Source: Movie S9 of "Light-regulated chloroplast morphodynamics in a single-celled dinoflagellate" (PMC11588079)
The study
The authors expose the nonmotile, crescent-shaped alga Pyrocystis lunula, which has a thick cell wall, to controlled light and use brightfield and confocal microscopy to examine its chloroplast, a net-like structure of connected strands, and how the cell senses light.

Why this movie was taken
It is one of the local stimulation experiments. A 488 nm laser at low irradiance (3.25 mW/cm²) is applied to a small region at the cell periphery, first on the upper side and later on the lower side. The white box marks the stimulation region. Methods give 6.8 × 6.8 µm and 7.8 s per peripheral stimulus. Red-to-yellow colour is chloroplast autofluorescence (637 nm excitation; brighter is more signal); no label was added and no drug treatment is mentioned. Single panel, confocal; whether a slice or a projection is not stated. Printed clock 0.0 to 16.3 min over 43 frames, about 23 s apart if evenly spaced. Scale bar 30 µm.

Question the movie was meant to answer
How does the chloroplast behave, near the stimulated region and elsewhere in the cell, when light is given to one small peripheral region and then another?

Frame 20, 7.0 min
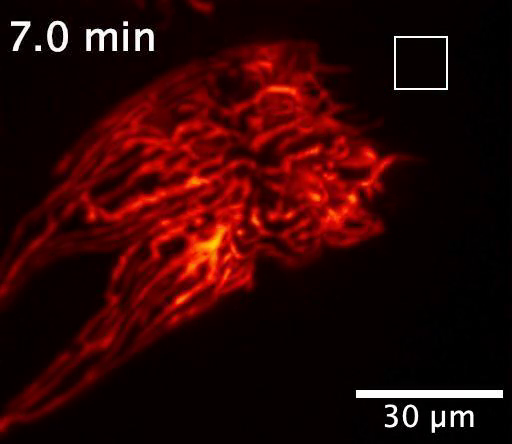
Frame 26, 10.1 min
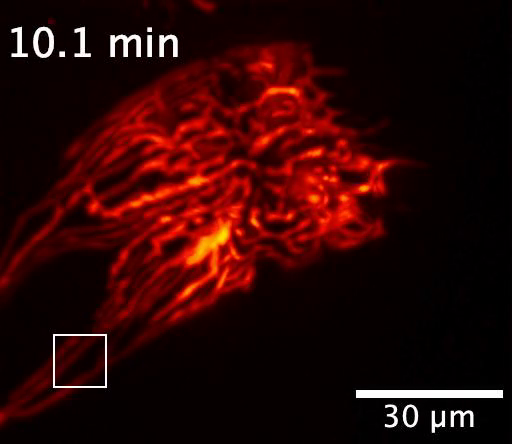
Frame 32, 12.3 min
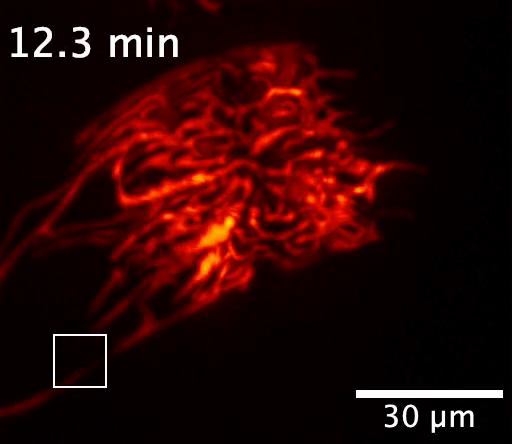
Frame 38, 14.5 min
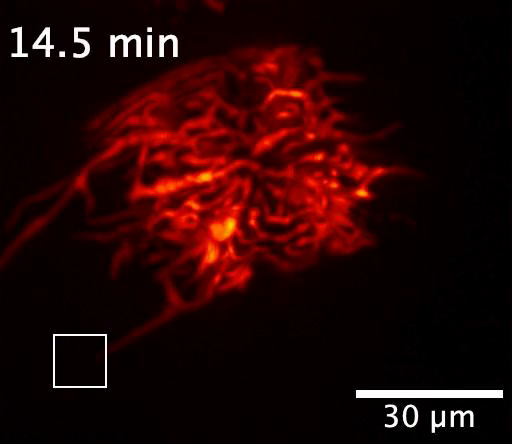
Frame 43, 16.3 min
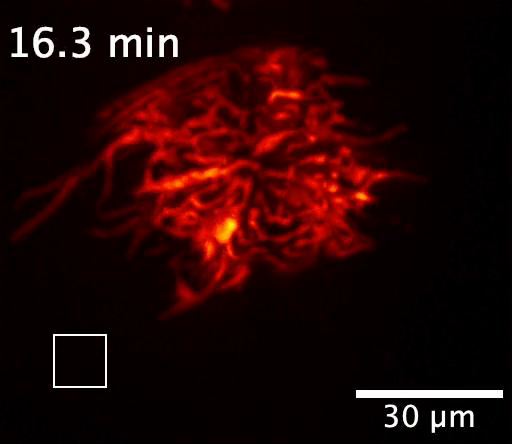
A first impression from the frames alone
A strand segment with a blunt, rounded leading end travels toward the cell centre, tail behind. Seen: at 10.5-10.8 min a rounded, thicker end appears beside the patch, facing the cell centre, with a thinner tail pointing outward. It moves about 12 µm centreward by 12.3 min and the tail clears the box. No equally thick strand is clearly visible ahead of it. Inference: if the leading end is free, the net ahead cannot be towing this piece. It would need its own drive along a cytoskeletal track or flow of the surrounding cytoplasm. That challenges the simple view of a linked net hauled in by tension. Caveat: a thin or out-of-plane connection ahead of the end could be missed.

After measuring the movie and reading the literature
"Free" chloroplast piece is probably still tethered
When this alga's chloroplast net is drawn to the cell centre in strong light, a piece with a rounded front end looks cut off, but raising the gain shows faint signal joining it to the net, so it need not be moving on its own.

Pyrocystis lunula draws its net-like chloroplast to the cell centre in strong light. The first reader saw a piece with a rounded front end moving inwards, nothing visible ahead, and inferred that a free end cannot be towed. The decisive tests (a z-stack, a membrane or actin label, a cut) are not available here, so force and drive remain untested.

The moving piece is real. One bead with a tail travels 12.1 µm from frame 27 to 32; image shift is about 0.4 µm. It does not shorten in frames 30-34, though it does in frames 35-36 when it folds into the net. A blunt end is already there in frames 17-22, before the second stimulus.

A free end is not supported. Signal joins bead and net in 5 of 5 testable frames (29-33), and it looks like a strand across its width in 4 of 5. It is three to five times open background, but only about one and a half times the blur between two neighbouring strands, with two usable controls. Frames 27-28 could not be tested. By frames 34-36 bead and net form one arch.

A more striking piece is in Movie S10, one arm of another cell. Its link fades from 113 to 10 in frames 5-8 and then recovers to 148 by frame 10. Narrow-profile checks show a thread, and the dimmest value is just above the halo level at that distance. This cuts both ways: at level 15 frame 8 has a gap of 1.25 µm, and an earlier labelling called the piece detached. A second S9 strand and an S8 blob also keep signal above background. In total, 4 of 4 gaps examined in 3 movies are dim but not empty.

In S10 the piece moves at 11.2, 12.2 and 11.9 µm/min while the link fades. That would suit drive along the strand, but a thin link may still pull.

The paper claims permanent connections, thickening strands and an actin requirement, which fits. It prints the S10 piece in Fig. 4B without comment. The nearest outside case is chloroplasts following stromules, where pull versus guide is also open.

Judgement: dimly tethered or folded strand 72%, free self-driven end 15%, focus alone 10%, artefact 3%. The sighting stands in part; its challenge to a linked net does not.

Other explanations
1. Truly free plastid end, moved by its own motors or by cytoplasmic flow: about 15%. For: in S10 the link nearly vanishes while speed stays 11.2, 12.2, 11.9 µm/min (3 intervals, 1 piece; the last two use crops close to the net). Actin is required for the motion (paper, SI Text IV). Against: signal above background in all 4 gaps examined. Note: drive along the whole length of a connected strand would give the same constant speed and is not excluded; only the argument from a free end fails.
2. Ordinary bright strand that dips out of the imaged plane: about 10% as the whole cause in S9. S9 frames are about 22 s apart but Methods give 45-60 s per stack, so S9 may be one slice or a shorter stack (inference). S10, about 63 s apart, fits full stacks and probably a projection (not stated), so focus explains it less well. This also leaves the piece connected.
3. Display, compression or drift: about 3%. The bead persists for 8 frames and moves about 30 times the measured shift.

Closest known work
PMC11588079 (source, opened): same net contraction, thickening and claimed permanent connection; it does not describe dim links or detached-looking pieces.
PMC5815851 (opened, passages): plant chloroplasts move in the direction of thin stromules anchored on actin; the authors say it is unknown whether stromules drive or only guide. Same: a plastid body following a thin extension. Differs: labelled stroma, leaf epidermis, separate chloroplasts, no light avoidance.
PMC4853393 (opened, passages): cp-actin chloroplast movement in green plants; no net.
PMC6876568 (opening only): fission of endoplasmic reticulum branches; another organelle.
Heimann et al. 2009 on actin and microtubules in P. lunula (SI ref. 4): not found in searches, not read.
LEFT AS NEW: only that 4 gaps in 3 of this paper's movies fade to very dim signal during contraction.

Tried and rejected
Threshold connectivity alone in S9: blur could explain it, so cross-profiles and controls were added. The frame 27 route ran along the drawn box and was dropped; two of four neighbour controls (frames 32-33) ran through other strands and were dropped. S10 labelling at >10 called frame 8 detached; with >=10 it is just joined, so that frame sits at the limit. S10 speeds before frame 6-7 depend on the crop and were not used. A junction on the convex strand in S9 moves at 2-10 µm/min in similar bursts, so the bead's speed is not exceptional.

